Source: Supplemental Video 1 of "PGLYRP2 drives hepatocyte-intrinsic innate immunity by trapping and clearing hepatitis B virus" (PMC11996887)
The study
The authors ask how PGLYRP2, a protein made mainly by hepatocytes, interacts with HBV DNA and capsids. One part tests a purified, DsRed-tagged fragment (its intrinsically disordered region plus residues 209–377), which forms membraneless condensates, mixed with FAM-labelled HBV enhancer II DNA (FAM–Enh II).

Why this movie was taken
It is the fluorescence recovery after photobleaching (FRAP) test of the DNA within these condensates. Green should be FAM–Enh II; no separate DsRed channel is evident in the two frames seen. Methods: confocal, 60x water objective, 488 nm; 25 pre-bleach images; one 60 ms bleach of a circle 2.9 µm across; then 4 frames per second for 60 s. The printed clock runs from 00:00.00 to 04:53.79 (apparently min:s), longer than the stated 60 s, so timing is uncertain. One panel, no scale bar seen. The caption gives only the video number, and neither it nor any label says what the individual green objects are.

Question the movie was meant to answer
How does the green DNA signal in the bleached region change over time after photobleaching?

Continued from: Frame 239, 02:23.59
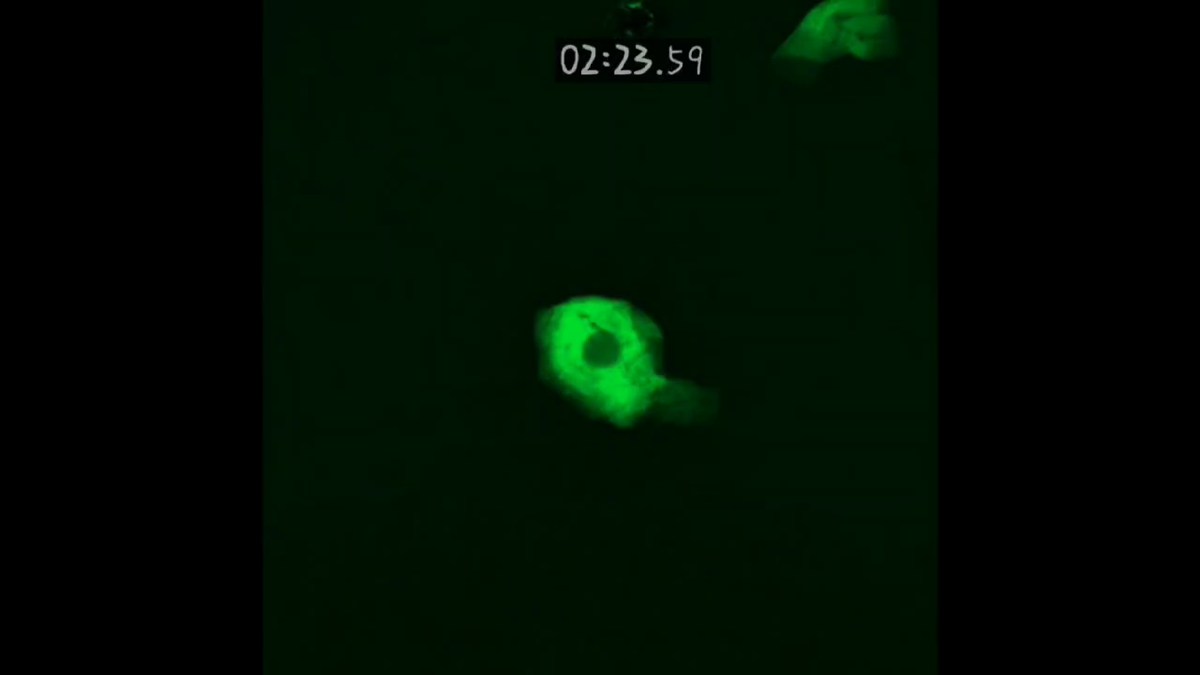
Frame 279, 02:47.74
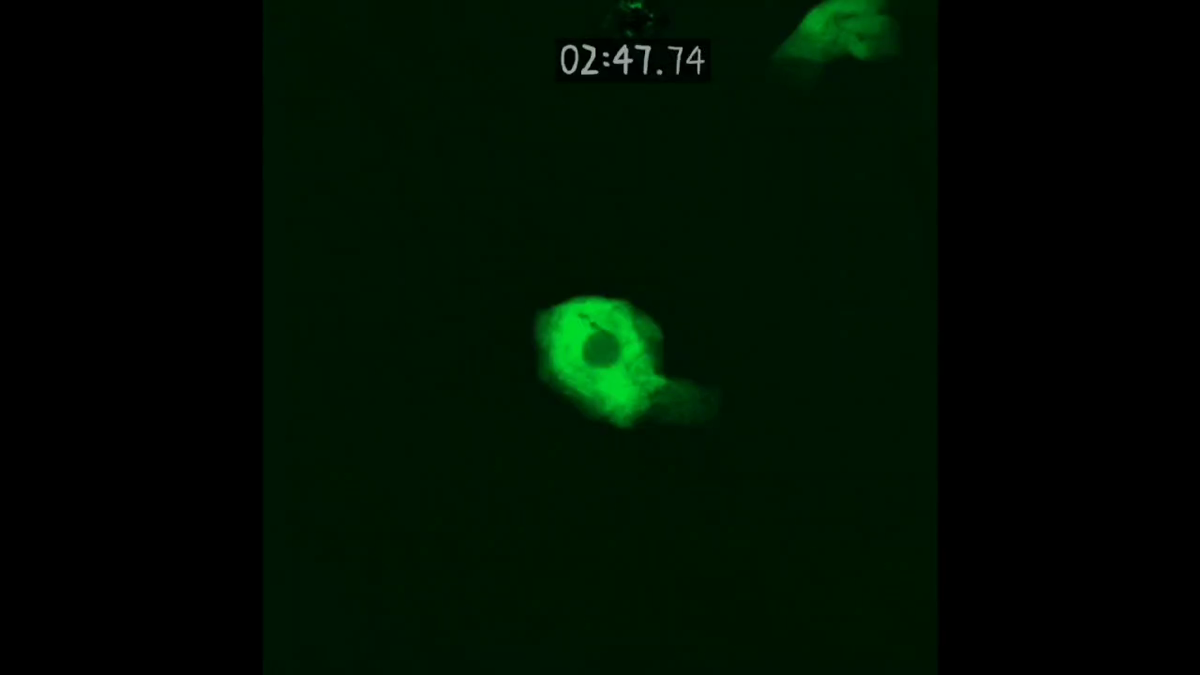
The bleached circle now regains some FAM signal: over these 24 clock seconds it brightens about twice as much as unbleached material of similar brightness, and it slightly outshines the condensate's faint shoulder, which was the brighter of the two just after the bleach. No simple change of display could reverse that order. About 148 clock seconds after it became fully dark, the circle has won back roughly a tenth of what the bleach removed.

The circle brightens evenly, with a rim still sharp, so DNA is not spreading in sideways from the surrounding material. Exchange along the depth of the condensate could do this, as could a focus shift toward less bleached layers. The late start is odd for mobile DNA, whose return should be fastest just after the bleach, so focus is a serious alternative.

The result also tells us about the label. FAM that had come off the DNA would be a small, fast molecule and should have refilled the circle early, unless it too stuck to the network. Most of the signal therefore probably comes from FAM still joined to held DNA.

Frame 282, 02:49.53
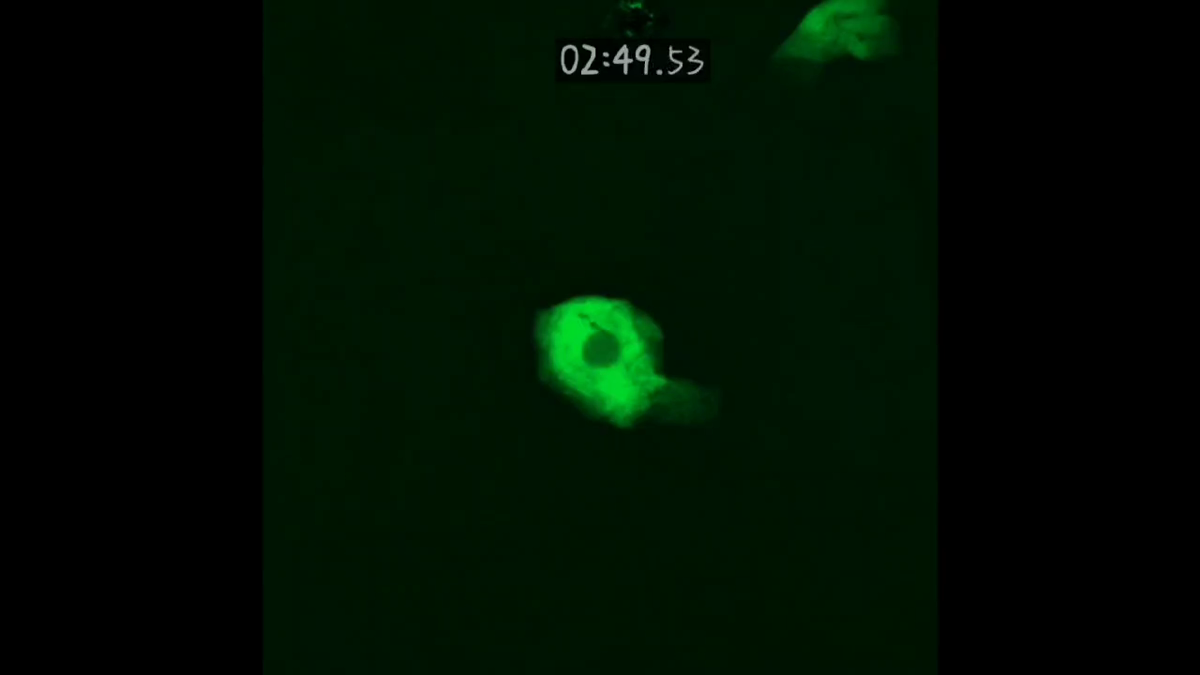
The enhancer DNA did not visibly move over these two clock seconds: the bleached circle is barely brighter than before and keeps its sharp rim, about 150 clock seconds after it became fully dark. So short an interval adds little evidence by itself, and the faint change in the surrounding solution is as small.

The timing does affect how slow the DNA must be. The clock advances about 0.6 s per frame, whereas the methods state four frames per second. If each video frame is one acquired image and the stated rate is right, the time since the bleach is nearer 60 s. The sharpness of the rim does not depend much on this choice: it has blurred by clearly less than 0.3 µm, so under either timing most DNA moves sideways at under about 0.001 µm² per second. That is far below free short DNA in water. The circle's slight overall brightening must then come by another route, such as along the depth of the condensate, or from a shift of focus.

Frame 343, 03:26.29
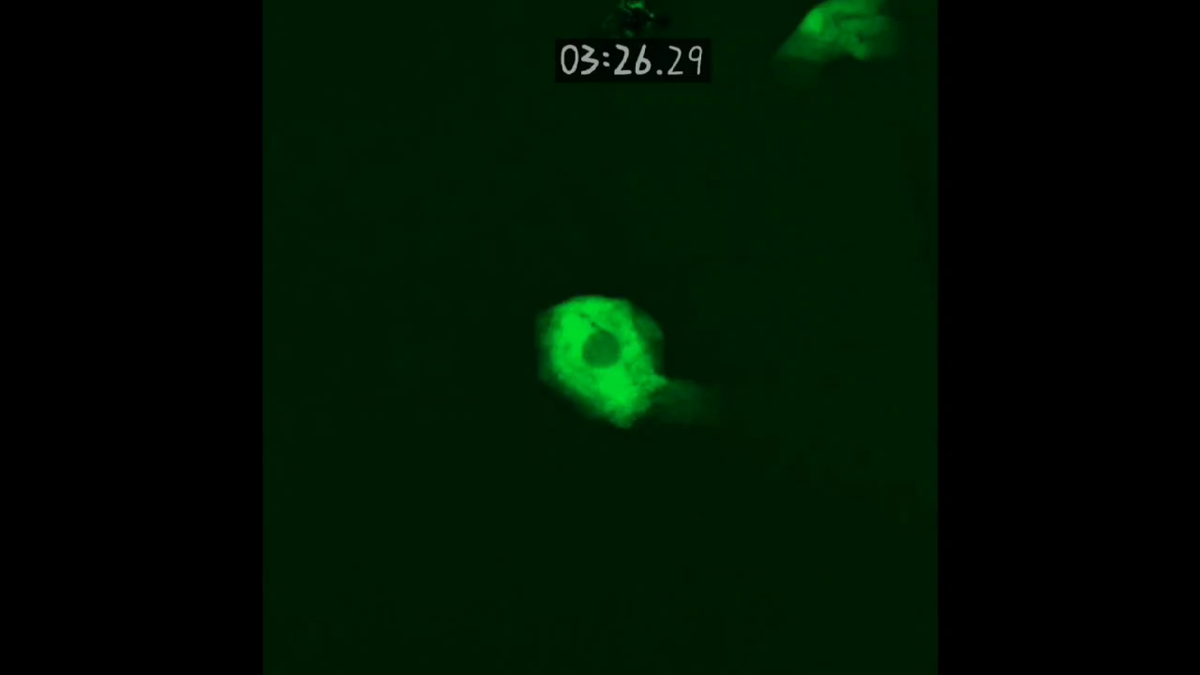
The bleached circle brightens more in these 37 clock seconds than in any interval since the bleach. About 186 clock seconds after it became fully dark, it has won back between a fifth and a quarter of the lost FAM signal, while unbleached material of the same brightness hardly changes.

The way it fills is informative. DNA diffusing in from the side would blur the edge well before reaching the centre, but the centre rises as much as the margin and the rim stays sharp. If blurring of about 0.3 µm would be noticeable, most DNA must diffuse sideways more slowly than roughly 0.001 µm² per second under either timing. An even rise points instead to DNA swapping through the thickness of the condensate, perhaps with the solution, which is also brightening, or to FAM recovering from a dark state.

A focus change into less bleached layers could also do it. In support, the condensate's brightest flank, shoulder and dimmer lobe lose contrast against the solution over the same interval, and a brighter patch stands out in the unbleached second body. Real exchange and focus drift therefore cannot yet be separated.

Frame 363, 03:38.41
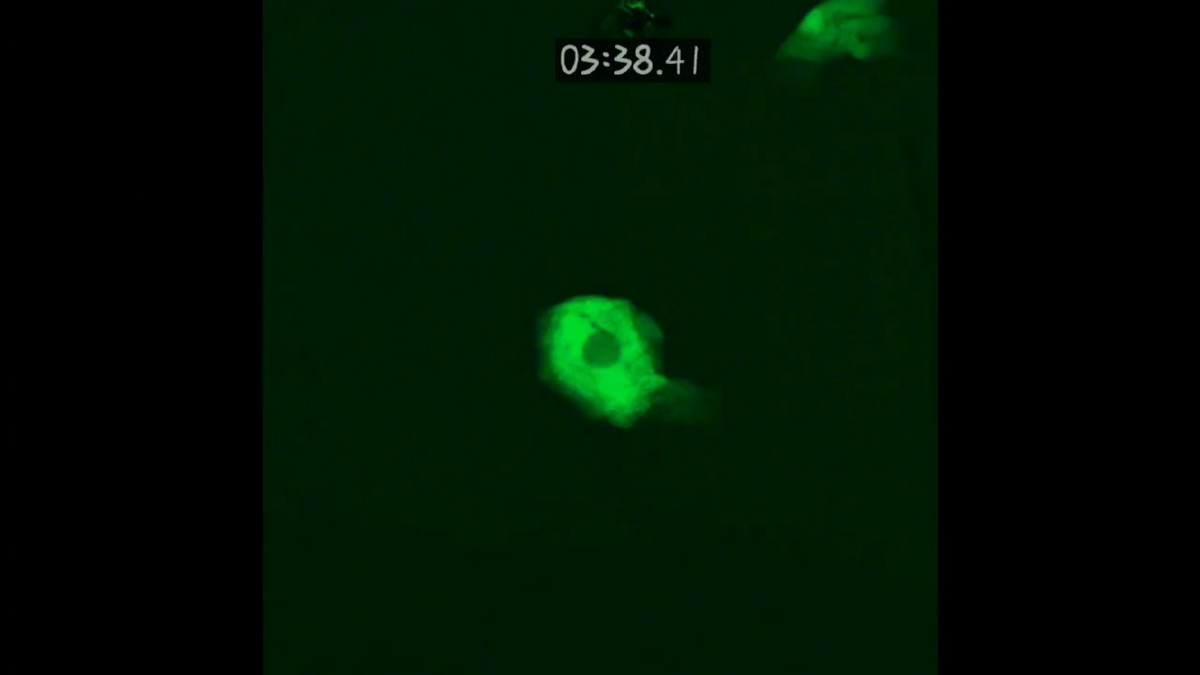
The slow brightening of the bleached circle pauses relative to its surroundings over these 12 clock seconds: it gains no more than unbleached material of the same brightness and keeps its sharp rim, about 199 clock seconds after it became fully dark. The narrow dark streak, whose far end looked softer at 03:26.29, is crisp again in the same position, so that softening was focus or encoding. The streak is nevertheless paler than just after the bleach, so DNA may have entered it or another layer may now be in view.

The lasting streak also bears on the condensate as a material. If it is a crack or seam, surface tension in a liquid would pull it closed. Assuming a tension of about 1 µN/m, within the low range reported for other condensates, a gap roughly half a micrometre wide that stays open this long implies a viscosity of at least hundreds of thousands of times that of water, or a solid-like network that does not flow. A fold or DNA-poor layer filled with protein could persist without such stiffness, and the DNA signal alone cannot exclude that.

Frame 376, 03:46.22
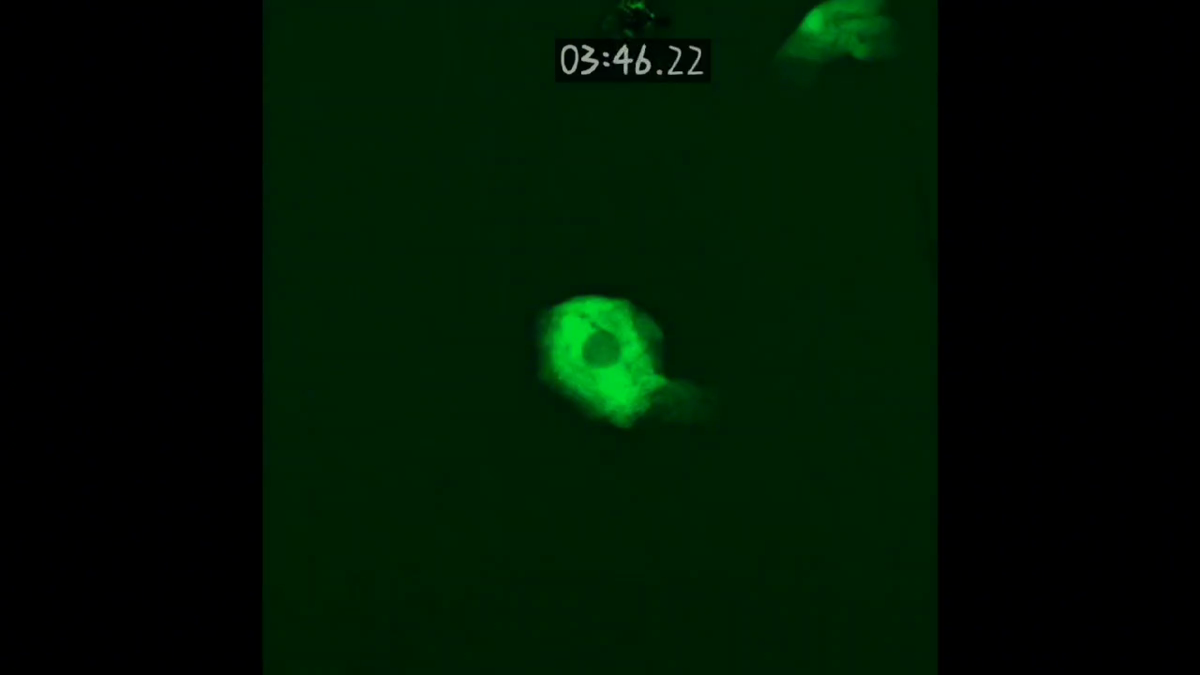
The bleached circle changes little over these eight clock seconds: about 206 clock seconds after it became fully dark, it holds the signal it had regained and keeps a distinct rim. The solution again brightens across the whole field, with no halo around the condensate, as either a display change or well-spread free DNA would look.

The glow inside the circle deserves a second look. An earlier note assigned it to FAM that escaped the bleach, and that probably explains the level just after bleaching. A small, fast-moving DNA pool could also have refilled the circle while bleaching was still under way. The later gain is a separate part, arriving only after two clock minutes or more, so it cannot be that fast pool. Bleaching the circle a second time would help: a fast pool would return at once, a slow exchanging one would return over minutes, and fixed, unbleached FAM would be lost. Either way, most of the DNA is held.

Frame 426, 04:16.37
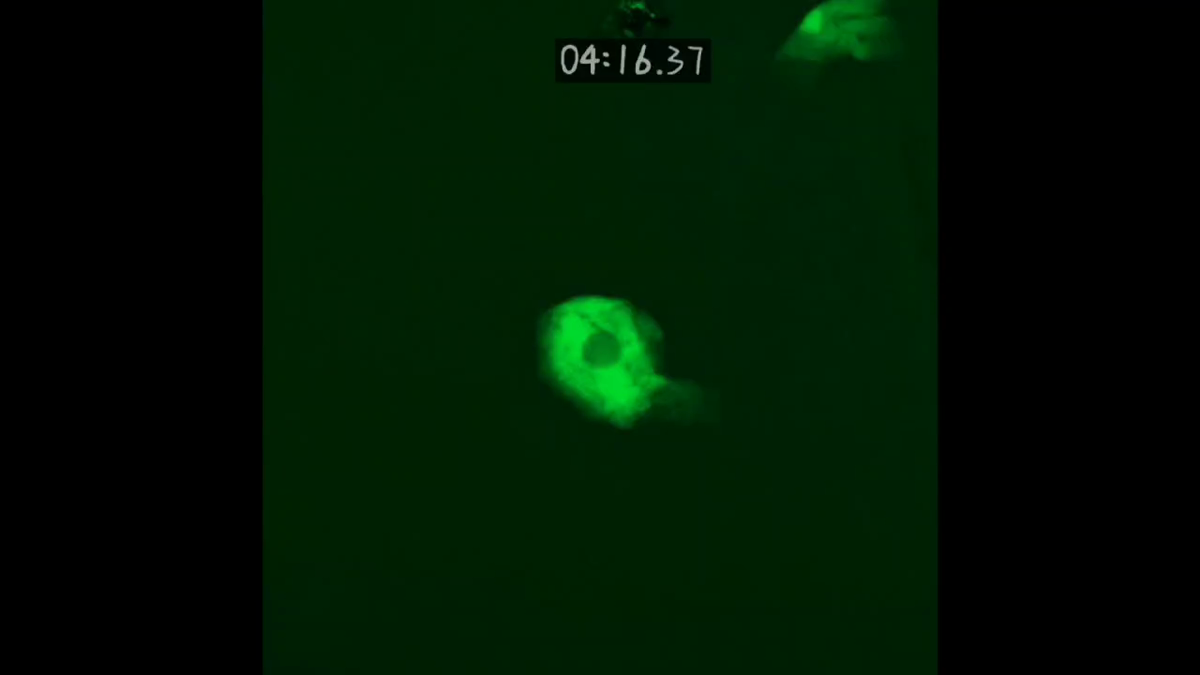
The bleached circle gains only a little more signal over these 30 clock seconds, so its rise is levelling off. About 236 clock seconds after it became fully dark, it has regained roughly a quarter of what the bleach removed, while its rim stays distinct. Most of the DNA is thus still held. The narrow streak, paler than at first, and the outlines of both bodies persist. A faint tint spreads unevenly through the solution in the last frame without following the condensate, so its pattern looks like encoding.

DNA this slow may be part of what holds the body together, and not only cargo caught in a protein mesh. If each DNA piece binds several PGLYRP2 fragments, it would act as a crosslinker, and enough such bridges would make a gel. That remains a guess. Adding DNase could test it: a DNA-crosslinked body should soften or dissolve, whereas a protein aggregate that merely traps DNA should lose FAM signal but keep its shape.

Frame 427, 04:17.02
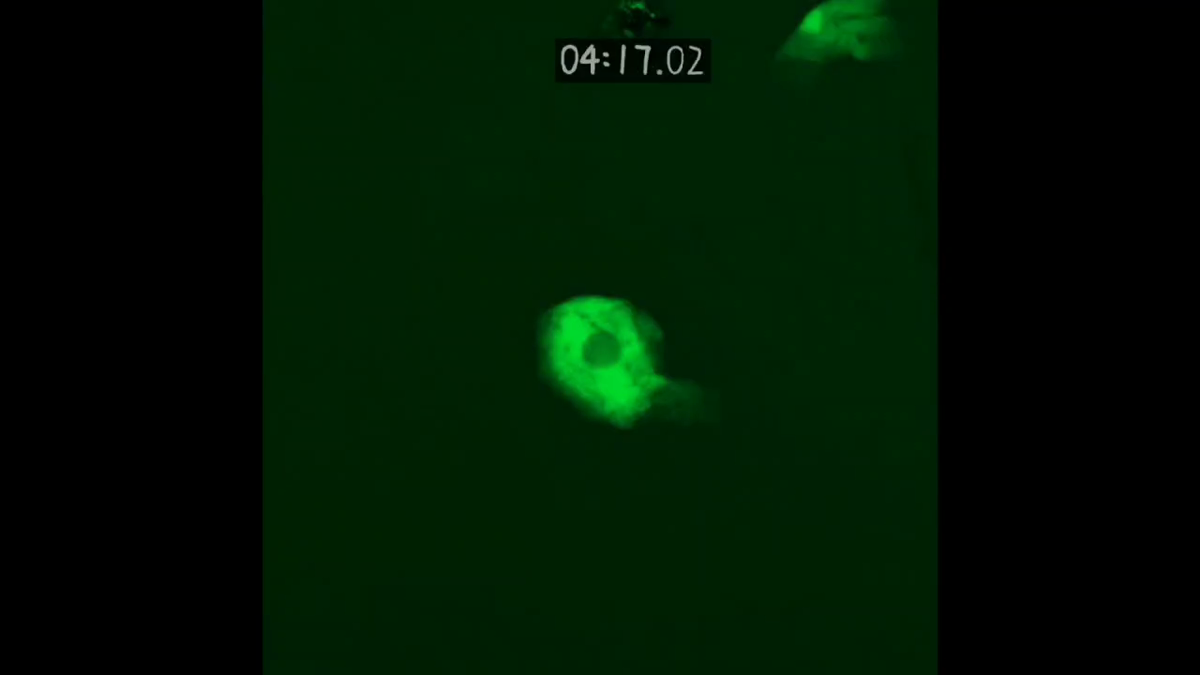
The enhancer DNA did not visibly move over this single step of about 0.65 clock seconds: the bleached circle keeps its depth and sharp rim about 237 clock seconds after it became fully dark, and both bodies keep their outlines. So short an interval adds almost nothing to the case for held DNA.

It does bear on the faint uneven tint in the solution at 04:16.37, which is already weaker. Judged against the 2.9 µm circle, the field is roughly 50 µm wide, while free DNA of about 100 to 150 base pairs would diffuse only some 5 µm in this time. DNA released from the condensate could not have spread out or cleared so fast, so the tint was encoding. This says nothing about the much slower, even brightening of the solution since the first minute: over minutes, free DNA would be well mixed, so a small leak from the condensates remains possible.

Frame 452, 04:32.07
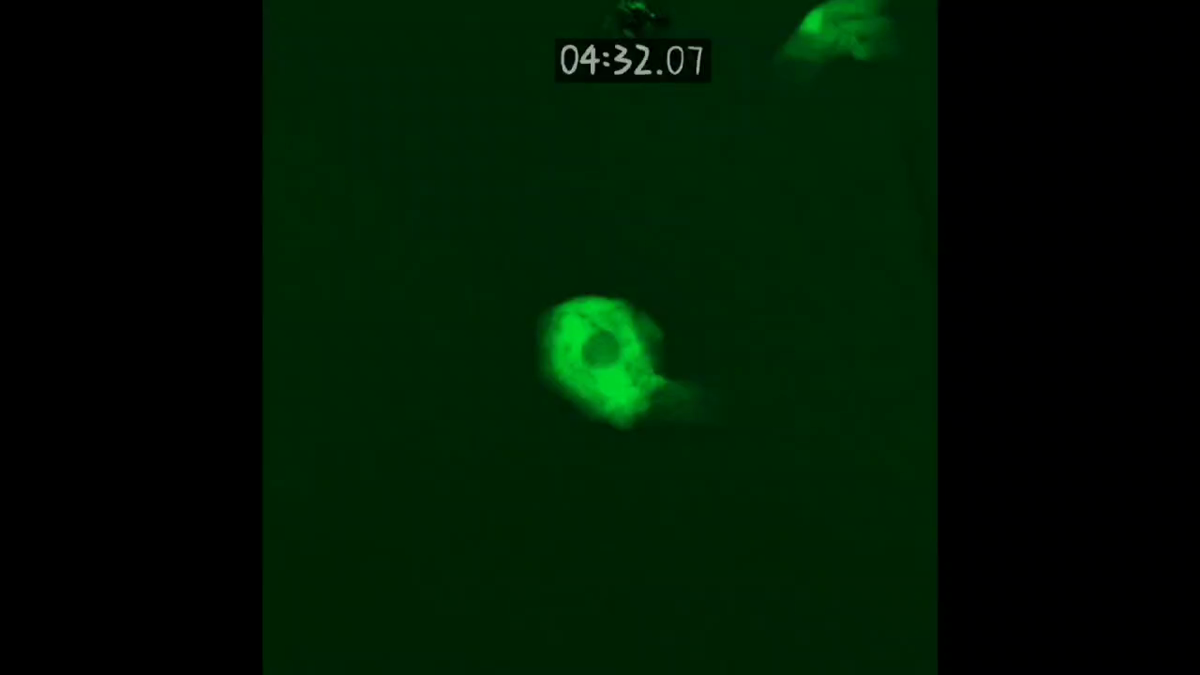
Most of the enhancer DNA stays in place over these 15 clock seconds: about 252 clock seconds after it became fully dark, the bleached circle is only slightly brighter than at the start of the interval and keeps its rim, so its slow gain has nearly stopped. The dimmer lobe and the second body look slightly softer in the last frame, but both do so at once and keep their positions, so this is probably focus or encoding and not DNA leaving them.

The movie shows that most DNA is held, but not whether PGLYRP2 recognises the enhancer II sequence. Contacts between positively charged protein segments and the DNA backbone could hold almost any DNA equally well. FAM-labelled DNA of the same length but scrambled sequence, bleached in the same way, would test this. In infected nuclei, HBV DNA is a circle of about 3.2 kilobases assembled with histones into a minichromosome (PMC7487718), so PGLYRP2 might hold it less tightly, or differently, than this purified DNA.

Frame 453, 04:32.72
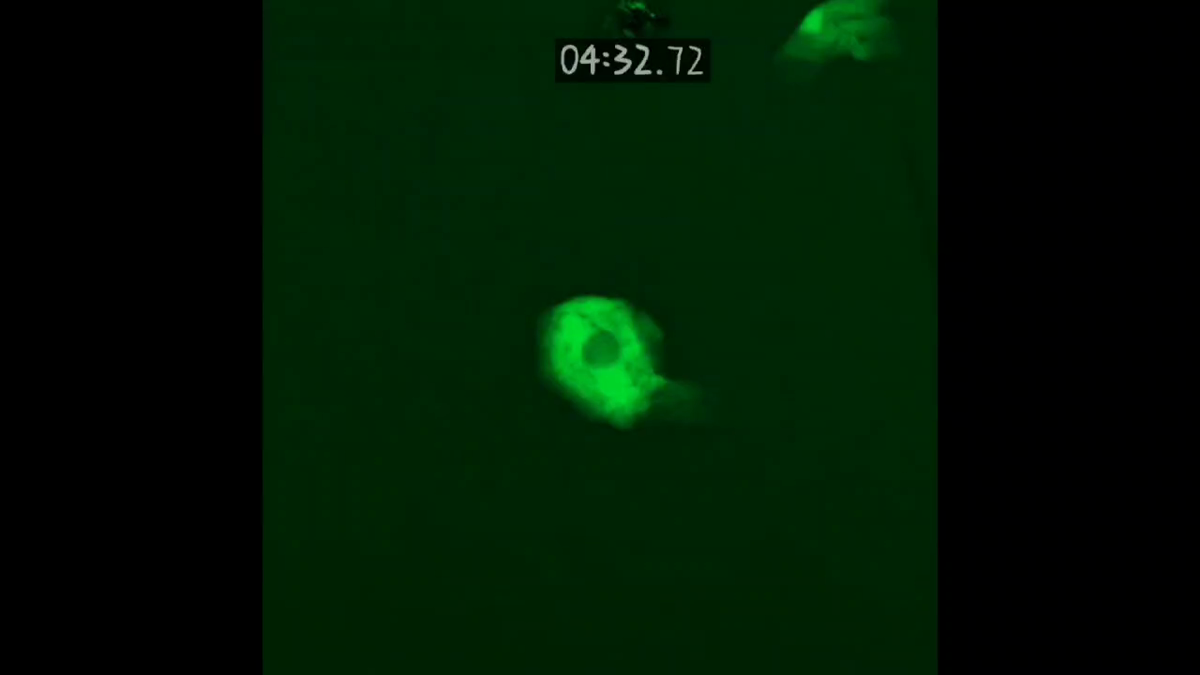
The enhancer DNA did not visibly move over this single step of about 0.65 clock seconds: the bleached circle keeps its depth and sharp rim about 253 clock seconds after it became fully dark, and the streak beside it and both bodies hold their outlines. The solution brightens by another small, even step.

So short a step adds almost no evidence, but the lasting sharp rim can be put in terms of binding. If DNA switches quickly between bound and free states, its sideways movement slows in proportion to the time it spends bound. Free short DNA in water moves at roughly 20 to 40 µm² per second, against the rim-based limit of about 0.001. Even if crowding slowed unbound DNA a hundredfold, it could be free well under 1% of the time. Permanent trapping would look the same. Movement this slow covers less than about a micrometre in the time available, so if the circle's partial brightening is arriving DNA, it came a short way through a thin or porous layer.

